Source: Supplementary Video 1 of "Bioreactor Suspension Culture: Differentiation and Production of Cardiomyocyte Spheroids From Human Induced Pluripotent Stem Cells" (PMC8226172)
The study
The authors adapt the GiWi method, in which small molecules first activate and then suppress Wnt signalling (CHIR99021, then IWR-1), to direct free-floating aggregates (spheroids) of human induced pluripotent stem cells towards cardiomyocytes in shaken suspension culture, and compare the cells with those made in flat monolayers.

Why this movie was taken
It shows living spheroids on day 12 of differentiation, from a 30 mL culture, the larger volume tested. Before differentiation, spheroids were passed through a 500 µm filter and collected on a 40 µm filter. From day 9 to day 12 they were kept in glucose-free medium with lactate to select for cardiomyocytes. It is a single transmitted-light view, apparently bright field; the dark bodies are spheroids, and no fluorescent marker is described. The pink background is not a reporter. Frame interval, duration and playback speed are not stated, and there is no scale bar or clock.

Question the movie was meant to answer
What do day 12 spheroids from the 30 mL culture look like, and what, if any, activity do they show?

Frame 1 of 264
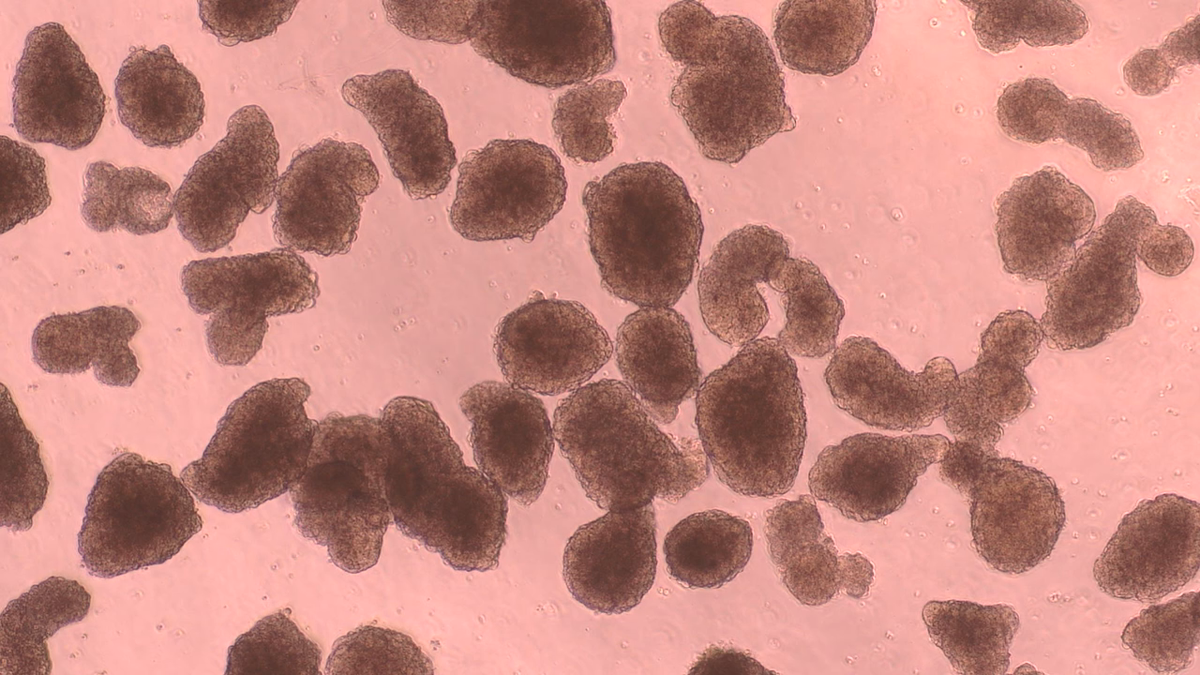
Each spheroid is a tissue of many cells, derived from pluripotent stem cells that were pushed towards mesoderm by Wnt activation and then towards the cardiac lineage by Wnt suppression. In such cultures, cardiomyocytes typically fire spontaneously by day 12. Calcium enters with each action potential and triggers further release from internal stores, sarcomeres shorten, and gap junctions pass the excitation on so that coupled cells contract together. The preceding three days in lactate without glucose should favour cardiomyocytes, which can oxidise lactate, over glycolysis-dependent cells, although this view cannot show purity.

The spheroids appear intact after that selection: their cells remain packed behind continuous, cobbled margins, and there is little loose debris between them. Their sizes and shapes vary widely, from compact ovals to bent, two- and three-lobed bodies. The necked forms probably arose when neighbouring spheroids adhered and fused, though uneven growth could also produce lobes. One small spheroid has a pale, rounded interior, perhaps a fluid-filled cavity. Dark centres mainly reflect thicker tissue and are not evidence of necrosis.

A still frame cannot reveal contraction. The test is whether the spheroids shorten rhythmically, whether whole bodies or only some lobes do so, and whether touching spheroids share a rhythm.

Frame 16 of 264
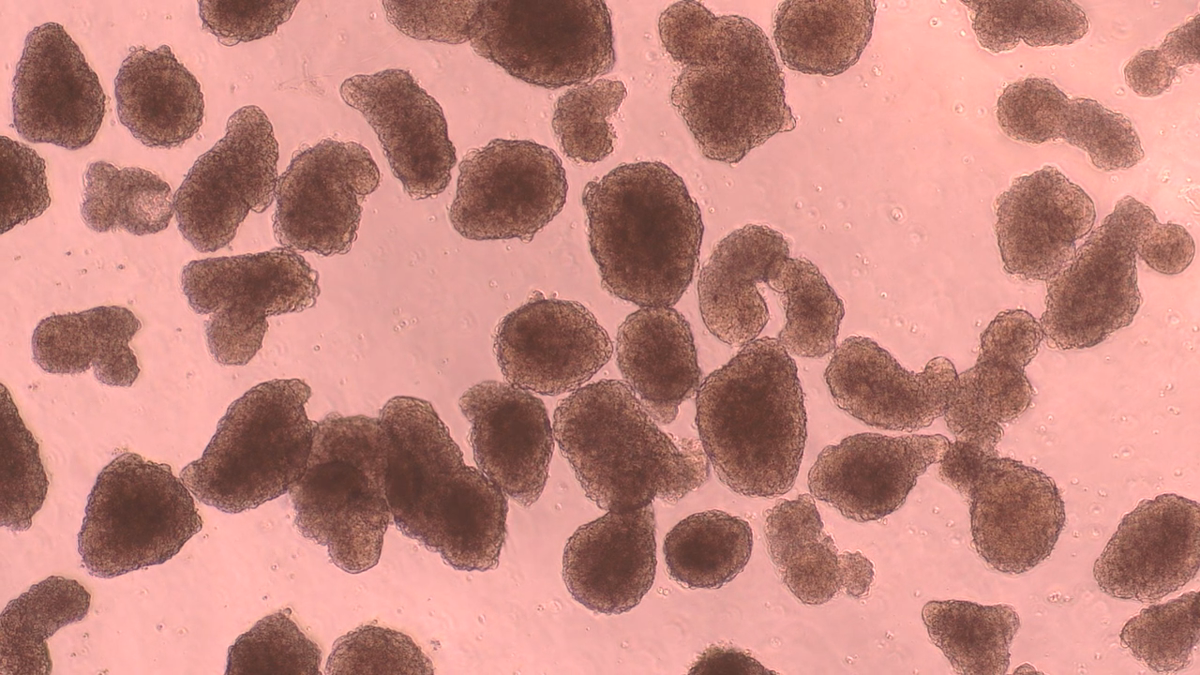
The spheroids are already beating, each on its own schedule. The small thin-walled spheroid jerks near frame 4 and is back at rest by about frame 16, while the round spheroid above it is still relaxing from a beat that began before the film. The comma-shaped, curved and broad oval spheroids deflect near frames 13-14. As the interval closes, the tapered spheroid with its round lobe, one arm of the horseshoe and the clustered spheroid begin to move.

The movements are easy to miss: margins shift by only about 1-2% of a body's width, mostly as small rocking or reshaping. A fast deflection in a few frames and a slower return fit cardiomyocytes shortening as calcium is released, then relengthening as it is pumped back into stores. Because neighbours start at different moments, a focus change or stage shift cannot explain this. The outlines keep nearly the same area, as expected of tissue that reshapes without losing volume.

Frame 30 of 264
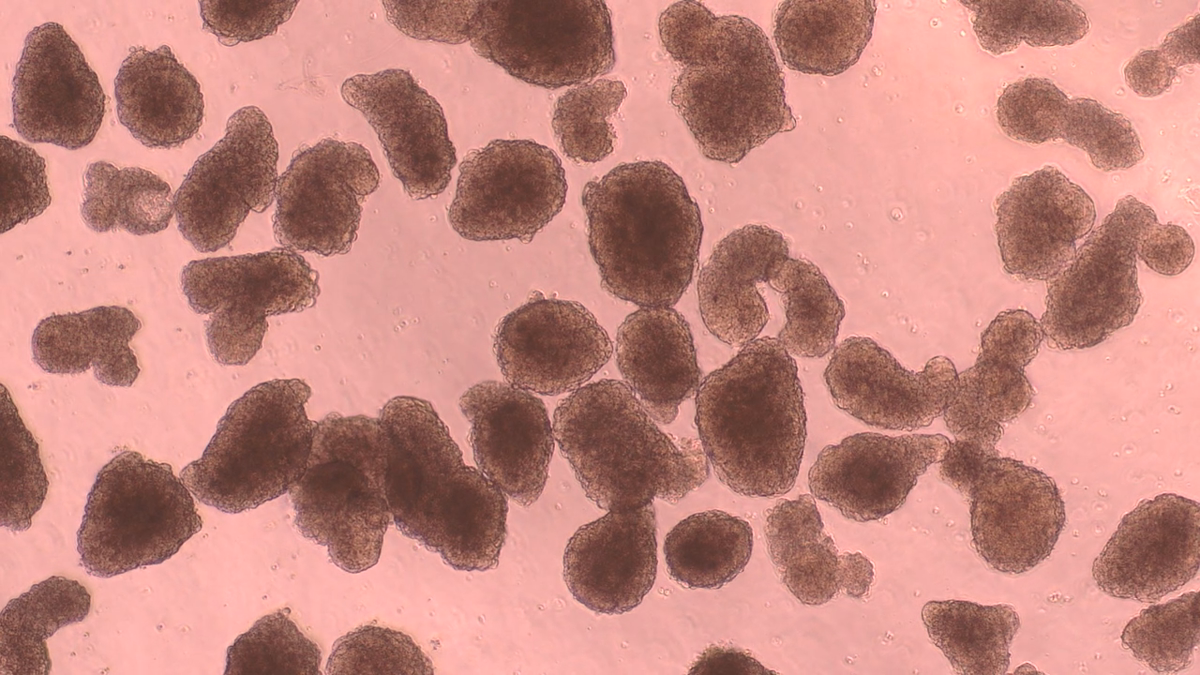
More spheroids join in, each at its own moment. The chain of joined lobes moves near frame 20, its pale bud shifting together with the lobe beside it, and the triangular spheroid deflects near frame 27. The broad oval spheroid, which moved around frame 14, stays in its displaced posture to the end of the interval, while the round spheroid near the thin-walled one comes to rest and stays there.

A deflection that takes only a few frames but is held for many fits tissue contraction: shortening is quick once calcium is released, whereas force decays more slowly as calcium is cleared. The chain starts about four frames after the tapered spheroid and its round lobe, although these bodies meet at the chain's upper lobe. That small delay could be slow conduction or two separate pacemakers; one beat of each cannot decide.

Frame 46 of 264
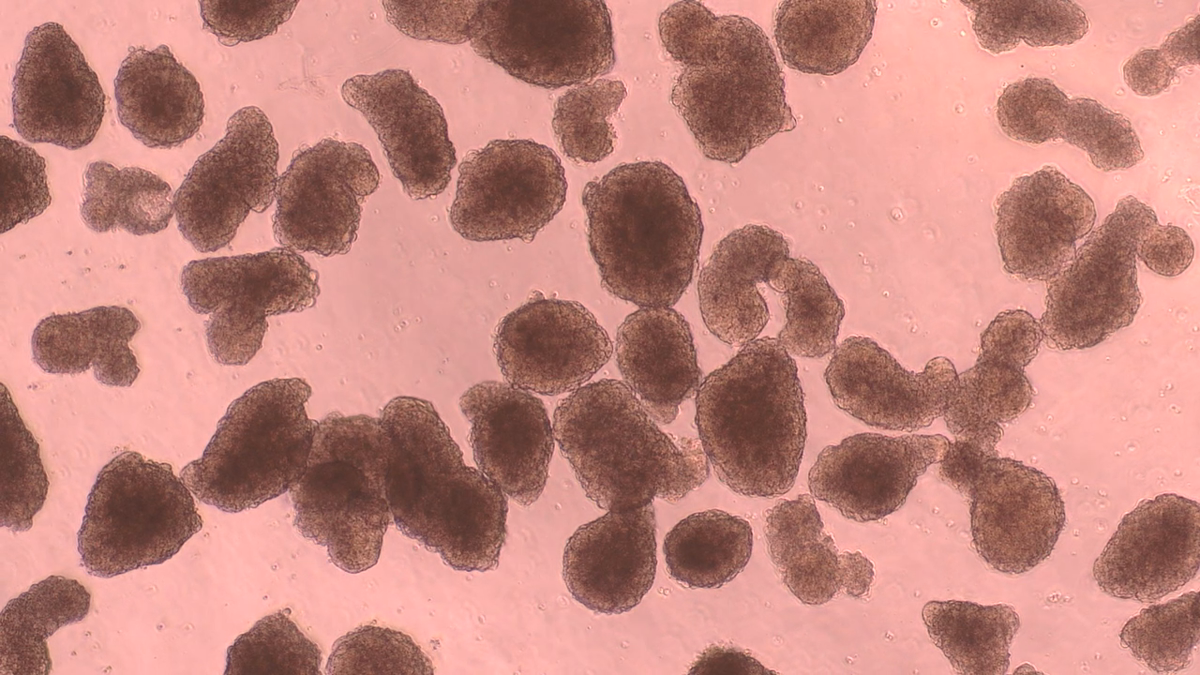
The thin-walled spheroid beats again near frame 45, about 41 frames after its first beat, the earliest sign of a repeating rhythm in one body. The round spheroid above it also deflects near frame 45, having rested for about 20 frames, and the small three-lobed spheroid moves at about frame 33. The broad oval spheroid returns to rest near frame 40.

In the clustered spheroid, the overlapping dark lobe relaxes after its deflection at about frame 16. Its edge sharpness is a poor guide to that cycle; the displacement of the tissue is more telling. If playback is near 30 frames per second, which is not stated, a 41-frame cycle is roughly 45 beats per minute. In cardiomyocytes made from pluripotent stem cells, such automatic firing comes from coupled calcium and membrane clocks (PMC13466060).

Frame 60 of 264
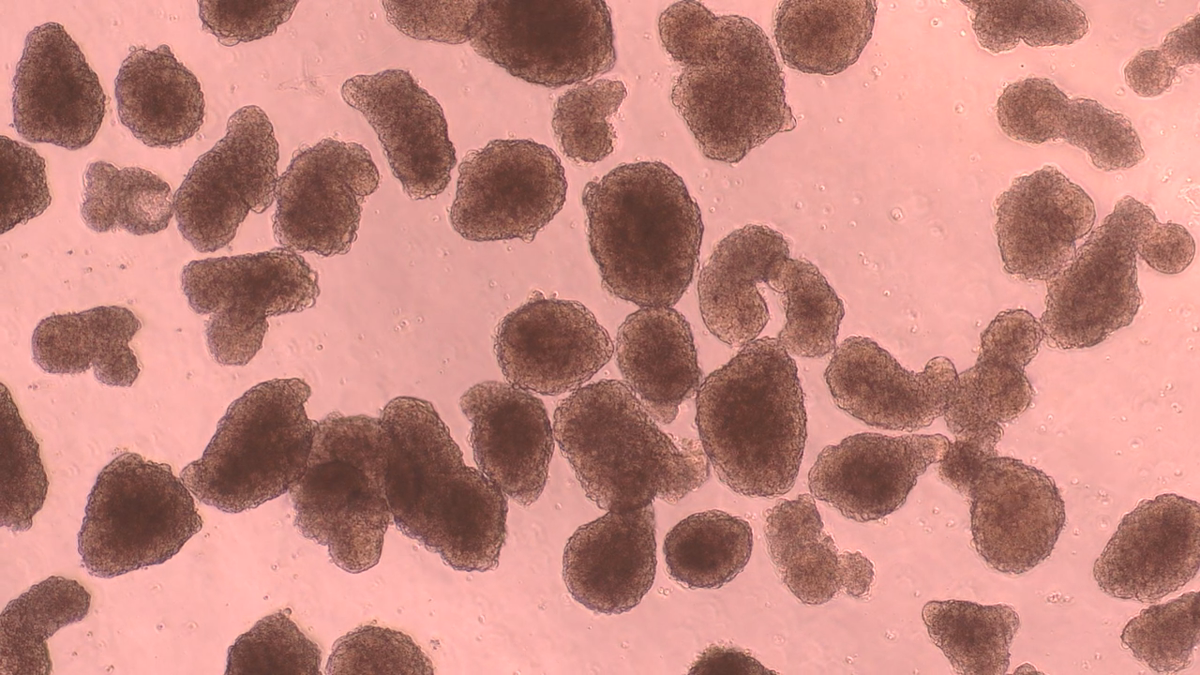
Beating now recurs across much of the population. The T-shaped spheroid jerks near frame 48, its bar and leg starting together, as expected if excitation crosses the whole body. The tapered spheroid, its round lobe and the chain's upper lobe move together near frame 57, about 42 frames after their previous beat. The round lobe swings by roughly 5% of its own width, the clearest single movement, and might partly be dragged by the tapered tip.

Two touching spheroids at the centre beat together near frame 55, again repeating a shared movement from about frame 8. A shared start could come from gap-junction coupling or from one body pulling the other; bright field cannot separate these. The horseshoe's left arm begins to move at frame 60, some 44 frames after its first deflection. The thin-walled spheroid relaxes, while the clustered spheroid's overlapping lobe stays at rest.

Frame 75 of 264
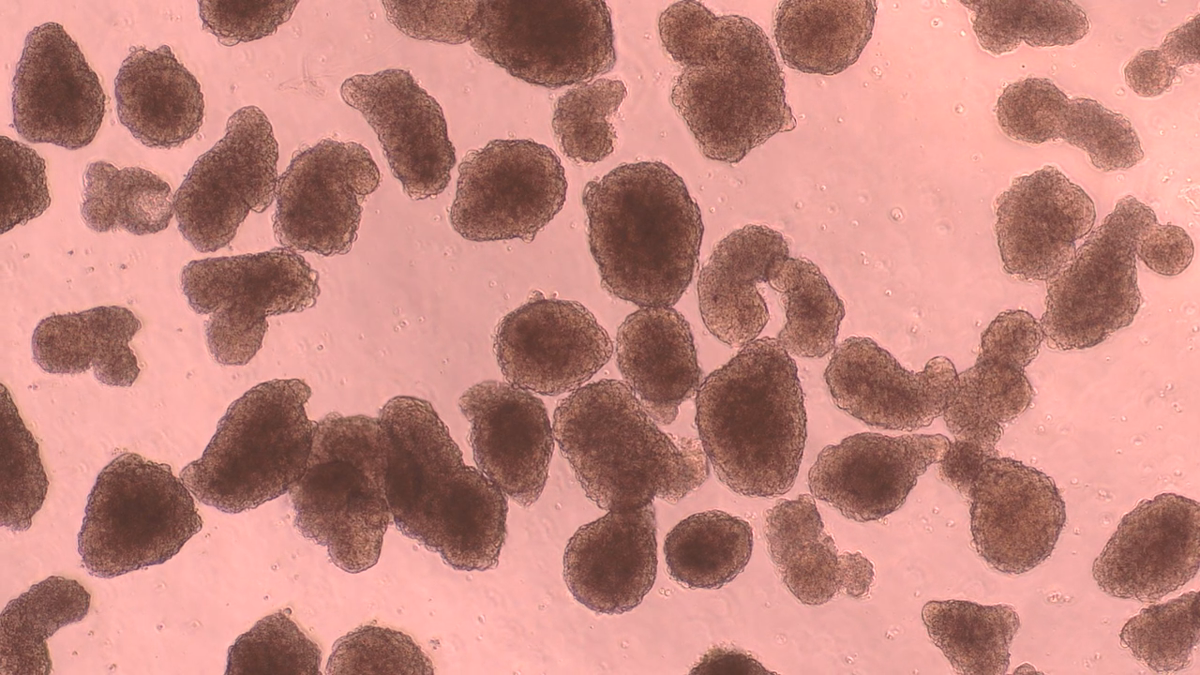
The clustered spheroid beats near frame 66, about 50 frames after its previous deflection. Its overlapping dark lobe, the elongated spheroid pressed against it and the adjoining large spheroid start within about a frame of each other, so a rhythm is shared across those contacts, by electrical coupling, mechanical pull or both.

The chain of joined lobes is not still either. Its pale bud and the lobe beside it shift together near frame 64, while the upper lobe moves with the tapered spheroid seven frames earlier. That gap was four frames in the first cycle, which begins to suggest two pacemakers rather than a fixed conduction delay. The round spheroid below the central pair also beats by itself near frame 62, seven frames after the spheroid it touches. Contact alone therefore does not guarantee a common rhythm. The curved and comma-shaped spheroids repeat near frame 66, each after 52-53 frames.

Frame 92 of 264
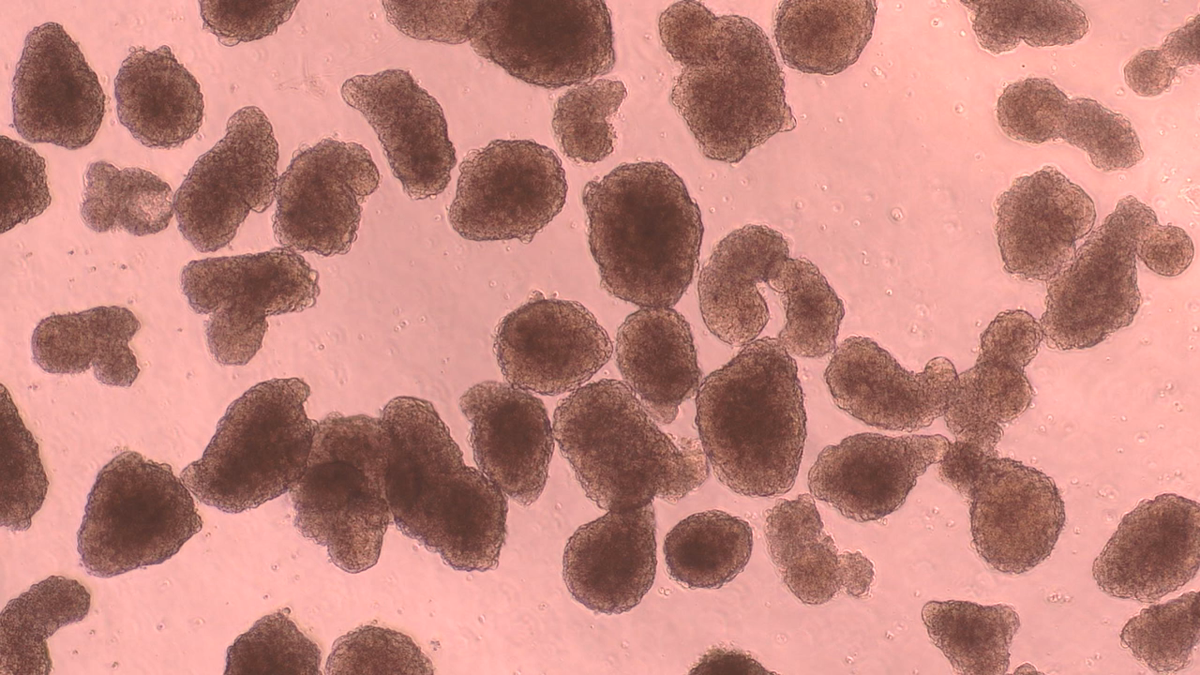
The thin-walled spheroid beats for the third time near frame 85, 40 frames after the last, and is still deformed at frame 92: the rim around its possible cavity and part of its outer margin both shift. The larger spheroid touching it does not follow, having beaten near frame 50, so these two bodies keep separate pacemakers despite their contact.

The broad oval spheroid deflects near frame 79, about 65 frames after its first beat, rocking by almost two degrees and holding that posture. The small three-lobed spheroid repeats after about 45 frames, and the triangular spheroid starts its second beat at the end, also after about 65. Cycle lengths thus differ between spheroids but recur within each one. That fits local pacemaking by cardiomyocytes in every body, each with its own balance of pacemaking currents and calcium handling. The clustered spheroid relaxes to rest.

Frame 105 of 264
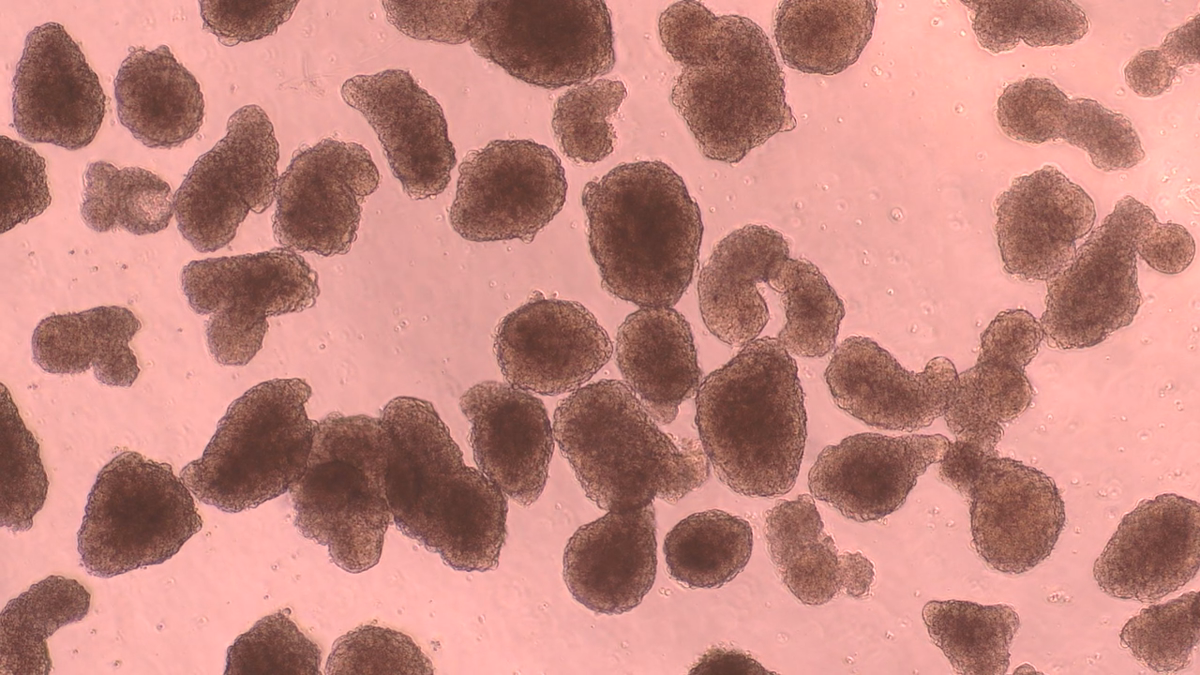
The thin-walled spheroid relaxes, its rim and outer margin returning to their earlier position, while several neighbours contract. The larger spheroid touching it beats near frame 103, after 53 frames. The T-shaped spheroid jerks near frame 96 with bar and leg together. The tapered spheroid, its round lobe and the chain's upper lobe move near frame 99, their third beat at a steady 42-frame spacing.

The two touching central spheroids again beat together near frame 103, keeping their 47-48-frame cycle, and the round spheroid above the thin-walled one begins its second filmed beat near frame 105, 60 frames after the first. Relaxation takes roughly 20 frames or more in these bodies, much longer than the onset, as expected when calcium must be pumped back into stores before cross-bridges let go. The clustered spheroid's overlapping lobe stays at rest here, so its softer edge does not mark a beat.

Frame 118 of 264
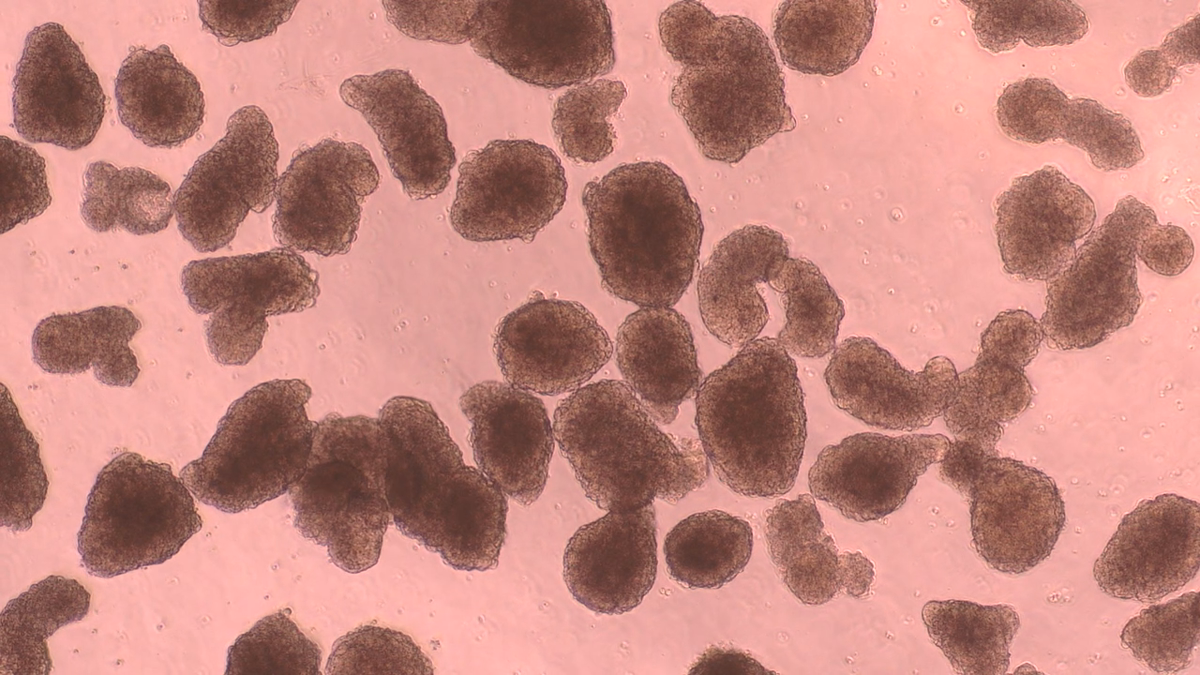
The clustered spheroid beats again near frame 113, 47 frames after its last. The overlapping dark lobe, its elongated neighbour and the adjoining large spheroid again start together, so their shared rhythm has now held for three beats. The cluster's pale lower tip is out of step: it moved near frames 20, 57 and 102, so it probably has a pacemaker of its own or belongs to a separate spheroid lying beneath.

A large spheroid and the lobed one touching it deflect together near frame 110. They had relaxed around frame 40 and then rested for some 65 frames, so a body that looks silent over a short stretch may simply have a long cycle. The chain's bud and neighbouring lobe beat near frame 106, about seven frames behind the tapered spheroid. The curved spheroid repeats near frame 116, after 50 frames, and the T-shaped spheroid relaxes.

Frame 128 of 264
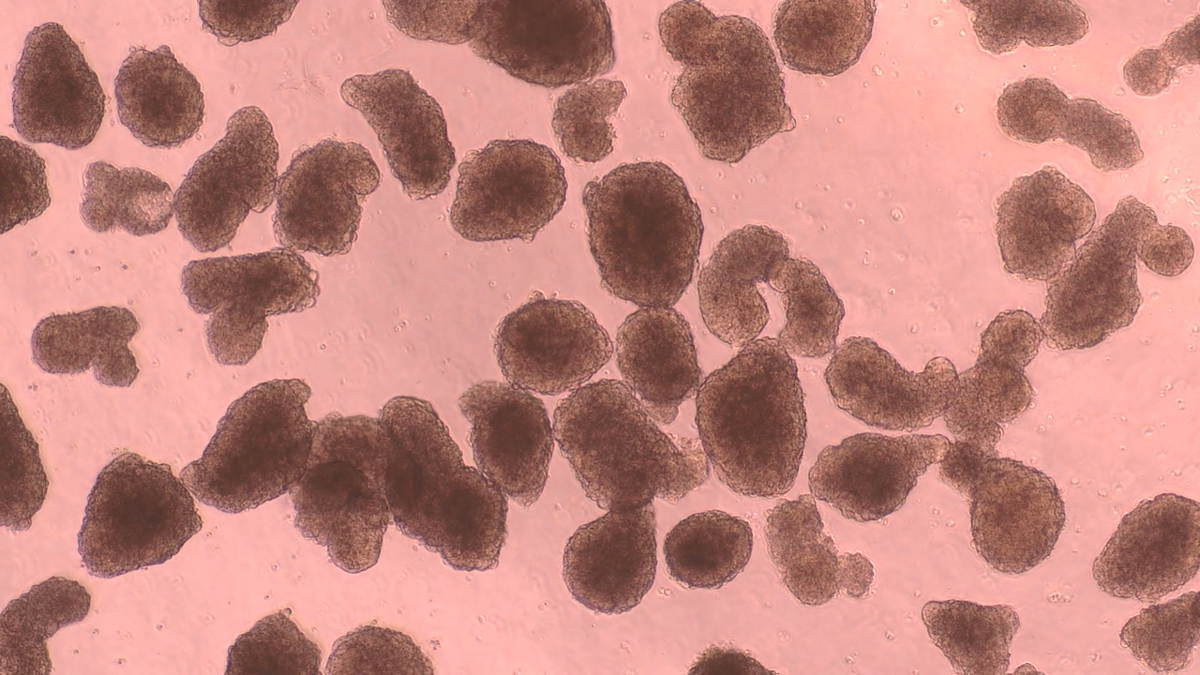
The thin-walled spheroid beats for the fourth time near frame 124, its intervals so far being 41, 40 and 39 frames, a regular local rhythm. Its rim and outer margin are still displaced at frame 128. The larger spheroid touching it keeps to its own schedule and does not follow.

The clustered spheroid remains in its deflected posture from the beat at about frame 113, so it and the thin-walled spheroid are some 11 frames out of step; at the preceding beat they were 19-21 apart. A changing offset is what two independent pacemakers produce and cannot be a shared focus or stage effect. The comma-shaped spheroid beats near frame 119, after 53 frames, and the small three-lobed spheroid near 125, after 47. The T-shaped spheroid, the horseshoe and the tapered spheroid are between beats, so their stillness here is diastolic rest rather than lack of activity.

